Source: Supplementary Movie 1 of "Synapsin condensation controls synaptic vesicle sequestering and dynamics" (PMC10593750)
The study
The authors purify synapsin 1, an abundant protein of nerve terminals, form condensates from it in vitro with PEG, with or without isolated synaptic vesicles, and track single molecules by fluorescence microscopy. They also track molecules in living neurons.

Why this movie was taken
It shows example recordings from the cell-free tracking experiment. Magenta is EGFP-synapsin 1, marking the condensate; cyan is sparse Halo7-synapsin 1 labelled with the dye JF549, for seeing single molecules (overlap looks white). Three panels show recordings at 60 Hz (left), 250 Hz (middle) and 1,000 Hz (right), i.e. 16.7, 4 and 1 ms per recorded frame. All are replayed at 30 Hz, so real time differs between panels; no clock is printed. Condensates are on glass, focused near their equator, under oblique-angle laser illumination. The caption gives 6 µM EGFP-synapsin 1, unlike the Methods mixture, and mentions no vesicles. Scale bar 5 µm.

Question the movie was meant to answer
How do individual synapsin 1 molecules behave in and around a condensate, viewed at different frame rates?

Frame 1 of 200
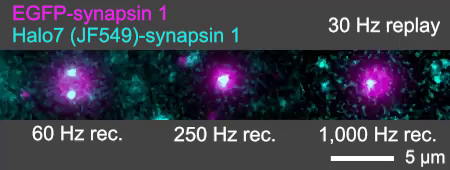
Synapsin 1 molecules here have separated from solution into round, micrometre-scale condensates, a pared-down version of the protein-rich phase thought to hold synaptic vesicles together in nerve terminals. Other work shows that synapsin's long disordered C-terminal region drives this assembly through many weak, reversible contacts; PEG crowding favours it in vitro, and in neurons phosphorylation during activity loosens it. No vesicles are mentioned for this sample, so any confinement need not involve membrane binding.

EGFP-synapsin 1 is already concentrated in one condensate per panel, roughly 2–3 µm across, so assembly is over and the experiment asks how single molecules move within an existing dense phase and in the dilute phase around it. The sparse Halo7-synapsin 1 gives two compact spots overlapping the left condensate and one in each of the others, probably single molecules or small groups that move little during an exposure. Outside, the Halo7 signal is mostly dim and smeared, as expected if molecules diffuse quickly or lie out of focus, although noise contributes and some brighter patches could be protein stuck to glass. One frame cannot show mobility; the following frames sample it every 16.7, 4 and 1 ms.

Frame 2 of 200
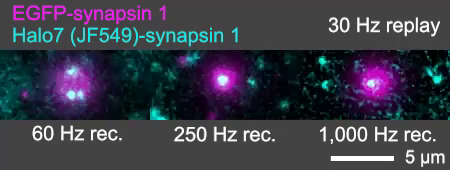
Within the condensate, some synapsin 1 molecules stay almost in place while others come and go, as expected if many weak contacts hold each molecule without freezing the whole phase. In the 60 Hz recording, the lower Halo7-synapsin 1 spot keeps its position over 16.7 ms, while a second spot appears roughly 0.7 µm beside it and the upper one dims and blurs. The newcomer could have diffused in from the dilute phase or from above or below the focal plane, or its dye could have switched on; one step cannot separate these.

The central spots at 250 and 1,000 Hz also persist, but only 4 and 1 ms have passed, so they are weaker evidence for binding. Outside, the dim 60 Hz pattern largely reshuffles, consistent with fast diffusion plus noise, whereas several bright spots at 1,000 Hz remain, either because 1 ms is too short for much movement or because they are stuck to glass.

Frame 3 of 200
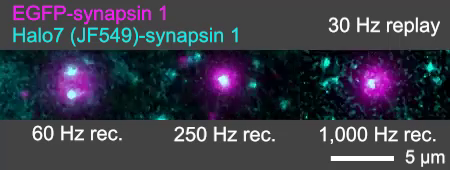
Two synapsin 1 molecules, or small clusters, hold their places in the 60 Hz condensate while a third is visible only briefly, which supports a mix of long and short stays in the dense phase. The lower Halo7-synapsin 1 spot has now kept its position for about 33 ms. The upper one is bright and compact again at its original site, so its earlier dimming was probably a brightness or focus fluctuation rather than a departure. The neighbour that appeared in the last frame has faded to a trace within 16.7 ms; it may have diffused away, left the focal plane or gone dark.

At 250 and 1,000 Hz the central spots persist, now over 8 and 2 ms. Outside the 250 Hz condensate, some spots also barely move, so staying put is not unique to the dense phase. Around the 1,000 Hz condensate, several spots shift or change shape within 1 ms, which weakens the idea that all are stuck to glass, though noise makes their identities uncertain.

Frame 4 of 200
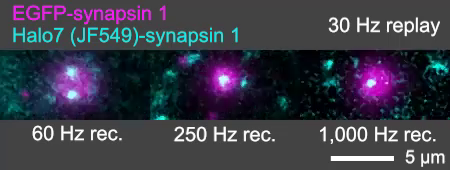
The two Halo7-synapsin 1 molecules or small clusters in the 60 Hz condensate have now held their places for about 50 ms, strengthening the case for slow motion in the dense phase. A freely diffusing protein of this size would probably move around a micrometre between such frames. Repeated weak contacts with neighbouring synapsins could hold them, but aggregates would look similar. The central spots at 250 and 1,000 Hz also stay, over 12 and 3 ms.

Beside the 250 Hz condensate, a spot now lies at its edge, about 0.7 µm from where one lay 4 ms earlier. If it is the same molecule, that step fits fast dilute-phase diffusion toward the condensate, but entry is not shown and identity is uncertain. Outside the 1,000 Hz condensate, two patches give way to one irregular patch. A shift of over half a micrometre in 1 ms is too fast for one protein, so different out-of-focus molecules and noise are likelier.

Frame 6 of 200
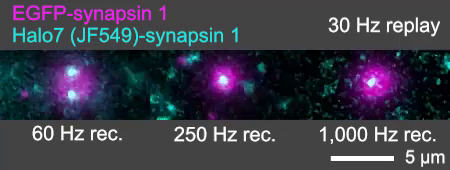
Synapsin 1 keeps a few long-lived residents in the dense phase while others pass through within a frame or two. In the 60 Hz condensate, both Halo7-synapsin 1 spots have held their sites for about 83 ms. Partway through, the lower one broadened to more than 1 µm on one side, then was compact again at its original site 16.7 ms later. The extra signal lay on the side where the brief neighbour appeared earlier, so either a second molecule stopped there or a single nearby molecule is flickering or moving in and out of focus. A short excursion and return by the resident itself is also possible.

At 250 Hz, the molecule at the condensate's edge faded within 4 ms, and a dim patch then lay just outside. Nothing appeared inside, so the approach suggested earlier gains no support. The central spots at 250 and 1,000 Hz persist over 20 and 5 ms, while much of the surrounding signal reshuffles, consistent with a faster dilute phase plus noise.

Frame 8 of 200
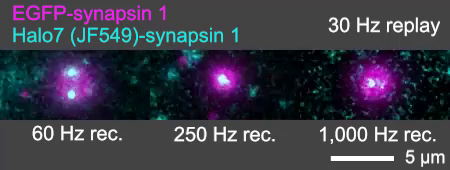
Long-stay synapsin 1 molecules remain at fixed sites in the dense phase while weaker signal comes and goes beside them. In the 60 Hz condensate, both Halo7-synapsin 1 residents have now held position for about 117 ms. The lower one grew a dim tail, about 0.7 µm long and pointing away from the upper one, then was compact again 16.7 ms later. This tail lies on a different side from the earlier broadening, so one neighbour flickering at a fixed place does not explain both. Separate brief visitors or out-of-focus molecules are likelier, though an excursion by the resident is not excluded.

The 1,000 Hz resident also spread into an irregular shape before becoming compact, all within 2 ms and without a lasting shift. One molecule held in a dense protein network should not wander that far so quickly, so low photon counts or overlapping neighbours are likelier.

Outside the 250 Hz condensate, one bright spot vanished within 4 ms while another stayed for 8 ms, so the surroundings also contain slow or glass-bound molecules.

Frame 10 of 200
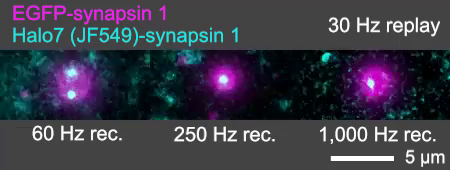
Resident synapsin 1 molecules stay put in the dense phase, now for about 150, 36 and 9 ms in the 60, 250 and 1,000 Hz recordings. In the 60 Hz condensate, the upper Halo7-synapsin 1 resident broadened to more than 1 µm for one 16.7 ms frame, then was compact again at its original site, while the lower one did not change. Because only one resident changed, a shift in focus or illumination across the whole field is unlikely. A second molecule passing through or a local excursion and return are likelier, and this resembles the earlier broadening at the lower site.

Outside the 1,000 Hz condensate, a bright compact spot appeared within 1 ms. A molecule may have diffused into focus or its dye switched on. Even a free protein would probably move only a few tenths of a micrometre per exposure, so compactness here is not evidence of binding; only persistence would be. Beside the 250 Hz condensate, a spot blurred and then disappeared over 8 ms, consistent with a brief dilute-phase passage.

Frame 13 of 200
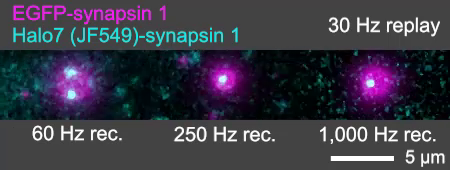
The resident synapsin 1 molecules, or small clusters, still occupy the same sites in the dense phase, now for about 200, 48 and 12 ms in the 60, 250 and 1,000 Hz recordings. The 1,000 Hz Halo7-synapsin 1 resident broke up and dimmed for one exposure, then was compact at its original site 1 ms later. That fits few photons per millisecond better than release and rebinding.

The bright spot outside the 1,000 Hz condensate dimmed within 1 ms and was gone by 2 ms, so nothing suggests it was bound; it either diffused out of focus or its dye went dark. Well outside the 250 Hz condensate, by contrast, a patch brightened, stayed within a few tenths of a micrometre for about 8 ms, then faded. A free protein could cover a similar distance per 4 ms, so slow diffusion in PEG, brief sticking to glass, or successive molecules could all explain it.

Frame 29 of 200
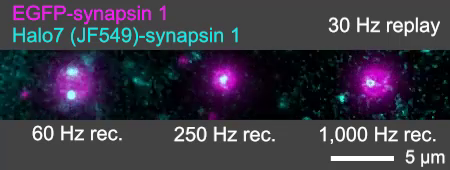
The resident synapsin 1 molecules or clusters outlast the brief visitors by a wide margin, having kept their sites in the dense phase for about 467, 112 and 28 ms in the 60, 250 and 1,000 Hz recordings. Free diffusion would carry a protein several micrometres in half a second, so the 60 Hz Halo7-synapsin 1 pair is strongly confined, although one immobile aggregate per site would look the same. The 1,000 Hz resident keeps changing outline around one position, and its hollow-looking centre is too small to read as structure.

About 5 µm from the 250 Hz condensate, a dim spot has flickered at one position throughout the recording, most simply synapsin stuck to glass whose dye varies in brightness. It is not the patch that brightened and faded earlier: that patch's site has gone dark and stayed dark, so a molecule passing through still fits there. Elsewhere outside that condensate, a brighter patch wanders within roughly 1 µm over about 32 ms before largely fading. One slowly diffusing molecule or several successive ones could explain it, and no entry into the condensate is visible.

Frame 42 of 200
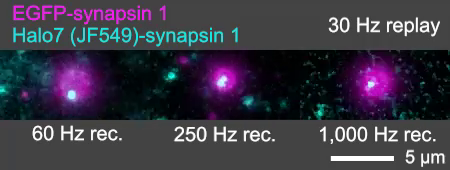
The 60 Hz condensate loses most of one long-stay synapsin 1 signal while its neighbour holds on, so the change is local and not a dissolving phase or a focus shift across the field. The upper Halo7-synapsin 1 resident dims at about 567 ms and falls within one more 16.7 ms frame to roughly a third of its brightness. A faint remnant stays at the same site. So sharp a drop fits bleaching of one or more dyes best, and the remnant suggests the site held at least two; unbinding of one molecule or a dimmer dye state remain possible. This resident was also broader than the lower one (about 0.8 against 0.55 µm), so the two probably lay at different depths. The lower resident has now stayed about 680 ms.

The 250 Hz resident gains a second bright lobe at about 144 ms, roughly 0.5 µm away and still there 20 ms later, perhaps a second molecule settling nearby. Outside that condensate, another spot keeps returning to one site, disappearing briefly then staying about 28 ms, which suggests glass-bound protein with a flickering dye. A compact spot at the 1,000 Hz condensate's edge is gone within 2 ms, with no visible entry, while the central resident reaches 41 ms.

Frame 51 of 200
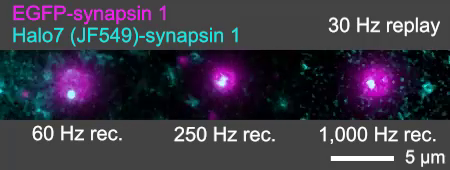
One synapsin 1 molecule or cluster remains bright and held in the 60 Hz condensate, now for about 830 ms, while its former neighbour has not recovered. Faint Halo7-synapsin 1 signal nevertheless persists at the neighbour's own site, with other faint signal drifting past. A steady remnant in place is not expected from passing molecules. A second, dimmer or deeper emitter left after bleaching of the first fits best.

In the 250 Hz condensate, the two lobes keep two distinct sites about 0.5 µm apart. The newer one fades and returns within 4–8 ms several times, while the original dims only slightly. Two confined emitters, one of them flickering, therefore explain the pair better than one dye changing shape, which supports a second molecule held near the first. A patch beside this condensate appears and is gone within about 8 ms, with no visible entry.

Next to the 60 Hz condensate, a spot brightens, fades within about 33 ms and recurs weakly near the same place, so repeated visits or flickering glass-bound protein are possible. The 1,000 Hz resident reaches 50 ms.

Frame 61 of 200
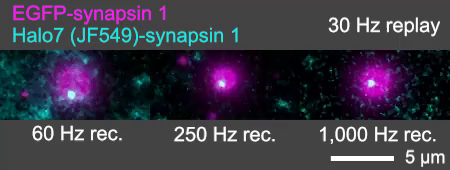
The dense phase swaps one held synapsin 1 for another in the 250 Hz condensate. The original Halo7-synapsin 1 resident fades between about 220 and 228 ms, having kept its site since the start. The compact spot that remains at 240 ms is the newer neighbour, about 0.5 µm away, which appeared at about 144 ms. Two nearby emitters with separate fates are therefore clear; whether the first bleached or unbound is not.

In the 60 Hz condensate, one molecule or cluster has now stayed at its site for about 1 s. The faint remnant at the lost neighbour's site falls to background at about 0.93 s. Loss in two sharp steps suggests at least two dyes had been held there, so a small cluster is plausible for that site. Patches brightened at this condensate's edge and faded within about 33 ms, consistent with passing dilute-phase molecules, but none can be followed inside.

Outside the 60 Hz condensate, a spot has kept one position for about 150 ms while its brightness varies, probably synapsin stuck to glass; immobility alone therefore does not prove dense-phase binding. The 1,000 Hz resident reaches 60 ms.

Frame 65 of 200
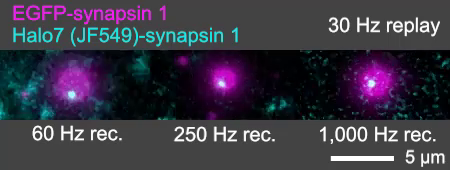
The dense phase still holds its resident while Halo7-synapsin 1 signal turns over around its rim. In the 60 Hz condensate, the resident reaches about 1.07 s at its site. Over the same interval, a patch at the condensate's top edge swells for one 16.7 ms frame and then fades, and another appears along its side for a single frame. These probably report molecules passing near the boundary, in or slightly out of focus, but neither can be followed inside.

Outside this condensate, the probable glass-stuck spot keeps its site, now for over 200 ms, which strengthens that reading. A different spot on the other side shifts by nearly 1 µm in 16.7 ms and then disappears, and a broad patch shows there later. Mobile molecules in the dilute phase would behave like this, so stuck and mobile synapsin coexist outside.

Beyond the 250 Hz condensate, a patch fades and returns to nearly the same place within about 12 ms, fitting flickering or repeated visits. The 250 Hz condensate's remaining emitter has held its site for about 112 ms, and the 1,000 Hz resident reaches 64 ms.

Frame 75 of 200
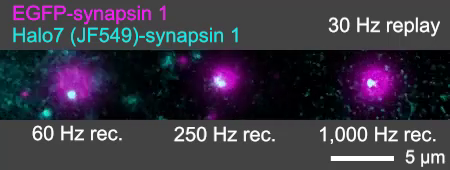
One synapsin 1 molecule appears to cross the rim of the 250 Hz condensate, the best candidate for entry so far. The held emitter stood alone until about 268 ms. At 276 ms a dim Halo7-synapsin 1 patch lies just outside the rim, roughly 0.8 µm from it; 4 ms later it is at the rim, and over the next 16 ms it moves inward in steps of about 0.1–0.2 µm, becoming a bright lobe beside the emitter. Steps this short every 4 ms, in a sparse field, make one molecule likelier than successive ones and suggest a few µm²/s or less, slower than free protein should move. A molecule passing above or below the condensate could look similar, so entry is probable but not proven, and nothing yet shows that it is held.

Around the 60 Hz condensate, broad patches appear beside the rim and then over it, but their steps are too large to link confidently. A compact spot farther out lasts under 50 ms, probably a brief pause on glass. By contrast, the glass-stuck spot has kept one site for about 400 ms. The 60 and 1,000 Hz residents reach about 1.23 s and 74 ms, and the held 250 Hz emitter about 150 ms.

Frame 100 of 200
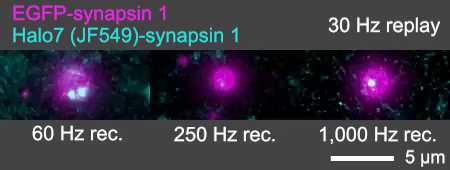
The dense phase exchanges held emitters one by one while a mobile molecule passes through. In the 250 Hz condensate, the molecule that appeared to enter was not captured: it moved on by about 0.6 µm within 8 ms, a streak lay on the far side at 312 ms, and it could not be found by about 324 ms. Slow but continuing motion inside contrasts with the emitter beside it, which held its site until it vanished within one frame at 340 ms, probably bleached or dark. Later a patch lies at the rim and dim signal appears inside, close to that emitter's site, but no path links them.

In the 60 Hz condensate, a second Halo7-synapsin 1 emitter appears at about 1.4 s, roughly 0.8 µm from the resident. It keeps its site for over 200 ms, dims for about 0.1 s, and is as bright as the resident by 1.65 s. No path leads to it, so capture from within or above the focal plane, or a dye recovering, all fit; dimming and recovery in place look like flicker.

The glass-stuck spot near the 60 Hz condensate lasts until about 1.43 s, then disappears in one step after about 0.6 s, so loss of signal alone does not mean release from the dense phase. The 1,000 Hz resident reaches 99 ms.

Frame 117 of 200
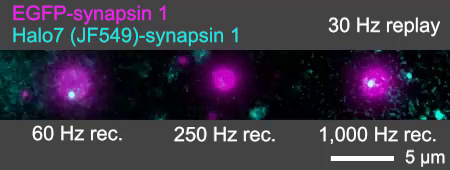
The dense phase again holds one synapsin 1 while a neighbour's stay ends. In the 60 Hz condensate, the newer Halo7-synapsin 1 emitter dims by about 1.80 s, is bright at the same site by 1.83 s and has gone by 1.93 s, after roughly half a second. This is its second dimming and recovery in place, which fits a flickering dye on one held molecule. Its absence may be bleaching, unbinding or another dark spell; the resident beside it remains.

The dim signal inside the 250 Hz condensate recurs until about 440 ms, within about 0.1 µm of the site where the bright emitter vanished, then fades. That emitter may therefore still be there in a dim state, or the site may keep attracting visitors. Outside, a broad patch shifts about 1 µm per 12 ms, nearing the condensate but not reaching it. If it is one molecule, that fits dilute-phase diffusion and contrasts sharply with the confined residents.

Beyond the 1,000 Hz condensate, a compact spot keeps its position over 3 ms, too briefly to show binding. The central resident reaches 116 ms.

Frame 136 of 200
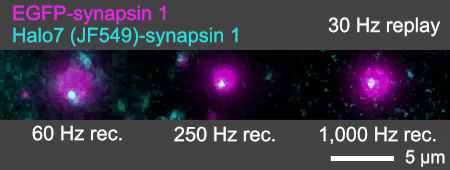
In the 250 Hz condensate, a Halo7-synapsin 1 spot returns to the very site where an emitter vanished. It is faint at 488 ms, bright at 492 ms and still in place at 540 ms. Its position matches the lost one to about 20 nm, after some 150 ms without bright signal. A newly captured molecule would rarely land so close, so the same held synapsin whose dye recovered is the likeliest reading; rebinding at one sticky site is possible. Long dark spells are plausible: a photoactivatable relative of this dye blinks in cycles of seconds (PMC7536177). The broad patch that seemed to near this condensate lay farther away 12 ms later and then vanished, so it gives no support for entry.

In the 60 Hz condensate, the resident reaches about 2.25 s. A dimmer lobe appears at about 2.0 s roughly 0.5 µm away, toward the rim, and keeps its site while its brightness varies, so it is probably a second held emitter. A smear outside was seen only briefly, consistent with passing dilute-phase protein.

The compact spot beyond the 1,000 Hz condensate recurs near one site over 19 ms, making flickering glass-bound synapsin more plausible there. The central resident reaches 135 ms.

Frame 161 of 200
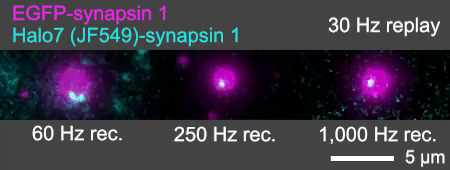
The 60 Hz condensate now holds three synapsin 1 emitters. Beside the oldest resident and the dimmer lobe, a bright Halo7-synapsin 1 spot appears at about 2.40 s, roughly 0.8 µm from the resident, and has stayed about 267 ms. The lobe remains separately visible about 0.55 µm from the new spot, so it has not simply brightened or moved. The new spot also lies about 0.5 µm from the site of the neighbour lost at 1.93 s, far more than the position uncertainty, so recovery of that dye in place is unlikely. Capture of another molecule, or an unseen one whose dye switched on, fits better.

A broad patch lay just outside the nearby rim at about 2.35 s, and signal flashed near the new site one frame later, before the stable spot. A molecule entering could do this, but steps of over 1 µm in 16.7 ms cannot be linked safely. Another rim patch at about 2.53 s comes too late to be the source.

The returned 250 Hz spot has stayed for about 150 ms, while nearby dilute-phase signal comes and goes. The 60 and 1,000 Hz residents reach about 2.67 s and 160 ms; the latter's brief change of shape at 152 ms leaves no lasting shift.

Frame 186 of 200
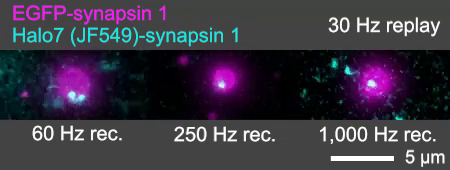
The dense phase kept all its current residents through this interval, so this is a spell of stable confinement rather than exchange. In the 60 Hz condensate, the bright second Halo7-synapsin 1 emitter has now stayed beside the oldest resident for about 680 ms, longer than the earlier neighbour's roughly half second, and the dimmer lobe still holds its place with them. The second emitter's position scatters by only about 0.02–0.03 µm per axis and hardly spreads further over 0.4 s, implying local diffusion of no more than about 0.001 µm²/s. That is as still as the glass-stuck spot seen earlier, so a small aggregate, or protein fixed to the glass beneath the condensate, would look the same as tight holding by the network. The residents reach about 3.08 s at 60 Hz, over 240 ms for the returned 250 Hz spot and 185 ms at 1,000 Hz.

By contrast, a patch far outside the 250 Hz condensate brightens by 688 ms, lies about 1.3 µm away at 708 ms and is gone by 724 ms. If it is one molecule, that fits dilute-phase diffusion. Two bright spots now lie outside the 1,000 Hz condensate, one near its rim, but neither is seen entering.

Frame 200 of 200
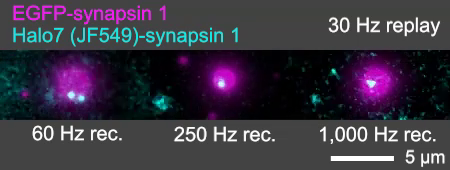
Synapsin 1 ends the recordings in two contrasting states: held almost still in the dense phase and apparently fast outside it. The Halo7-synapsin 1 residents keep their sites to the end, about 3.32 s for the oldest at 60 Hz, about 0.92 s for its bright neighbour, over 300 ms for the returned 250 Hz spot and 199 ms at 1,000 Hz. These are minimum stays, because the recordings stop first. Only the dimmer 60 Hz lobe fades, over roughly the last 0.2 s, while the two beside it stay, so that loss is local.

Far from the 250 Hz condensate, a patch brightens by 768 ms, shifts about 1 µm by 776 ms and another 2 µm by 788 ms, ending farther from the condensate. If it is one molecule, that implies tens of µm²/s, over ten thousandfold faster than the confined spots, though PEG should slow a free protein and successive molecules could contribute. The bright spot near the 1,000 Hz rim fades within 5 ms without visible entry.

Many weak contacts probably explain the confinement, but small aggregates or attachment to glass below remain possible. The crossing seen earlier at 250 Hz is the nearest to an observed entry, and it was not followed by capture.

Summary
Synapsin 1 forms a dense phase here, probably through many weak contacts of its disordered region, with a dilute phase outside. The condensates, about 2.3–3.2 µm across, exist at the start and neither change outline nor fade, as a static EGFP reference image would also look.

In the 60 Hz condensate, one Halo7-synapsin 1 emitter keeps its site for all 3.32 s. A second, broader one is lost in two steps, at about 0.58 and 0.93 s. Another appears at about 1.4 s, 0.8 µm from the long-stay resident, and is gone by 1.93 s. A dim lobe holds a third site from about 2.0 s and fades near the end, and a bright emitter appears at about 2.4 s and stays for 0.92 s. At 250 Hz, the first resident is lost by about 228 ms. A neighbour 0.5 µm away, present from about 144 ms, vanishes at 340 ms; a spot returns to that same site at 492 ms and lasts to the end, at 796 ms. The 1,000 Hz resident persists for 199 ms.

Outside, most signal reshuffles between frames, as expected of fast molecules plus noise. Some spots stay put for up to 0.6 s, probably on glass. Bleaching, blinking and unbinding cannot be separated in most cases.

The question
The movie answers partly. Inside, some synapsin 1 molecules or small aggregates are strongly confined: the 60 Hz resident holds its site in frames 1–200, and its bright neighbour moves no faster than about 0.001 µm²/s in frames 145–200. Outside, signal is mostly brief, and apparent jumps of 1–2 µm within 8–12 ms (250 Hz, last few frames) suggest fast diffusion, but linking those patches is uncertain. One patch shows an intermediate behaviour: in frames 70–77 at 250 Hz it crosses the rim in mostly short steps and keeps moving inside, then is lost after a streak in frame 79, fitting mobile synapsin within the dense phase.

The frame rates complement each other. At 60 Hz long stays are visible but fast molecules blur; 250 Hz best shows motion; 1,000 Hz gives too few photons and too little time to show binding. Passage above or below the condensate cannot be excluded for that crossing. Quantities need tracking of many molecules.

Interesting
First, a 250 Hz spot returns within about 20 nm of a site that was dark for some 150 ms (frames 86–124), with weak signal there meanwhile. One held molecule with a long dye dark state is likeliest; a sticky site is the alternative. By contrast, the successive 60 Hz emitters (frames 86–116, 120 onward and 145–200) sit about 0.5 µm apart, so they are not one dye returning in place. Confidence in the positions is high, in the cause moderate. Blinking controls on fixed protein would test it.

Second, the oldest resident stays still for over 3 s in a phase often described as liquid. It could be a gel-like region, an aggregate, or protein fixed to the glass beneath, since glass-stuck spots outside look almost as sharp and as still. In FUS condensates, confined nanodomains have been tracked (PMC12047979), but that is another protein. I am confident of the immobility, not its cause. Depth-resolved tracking on passivated glass, bleaching-step counts and a condensate age series would help.

Third, small EGFP-synapsin 1 spots sit near the 60 and 250 Hz condensates throughout without merging. A long-lived Halo7 spot lies about 1 µm beside one, and Halo7 signal overlaps the EGFP spots only briefly, not clearly more often than elsewhere. Capture by them is therefore unsupported here, though the movie is short and the EGFP image may be static.

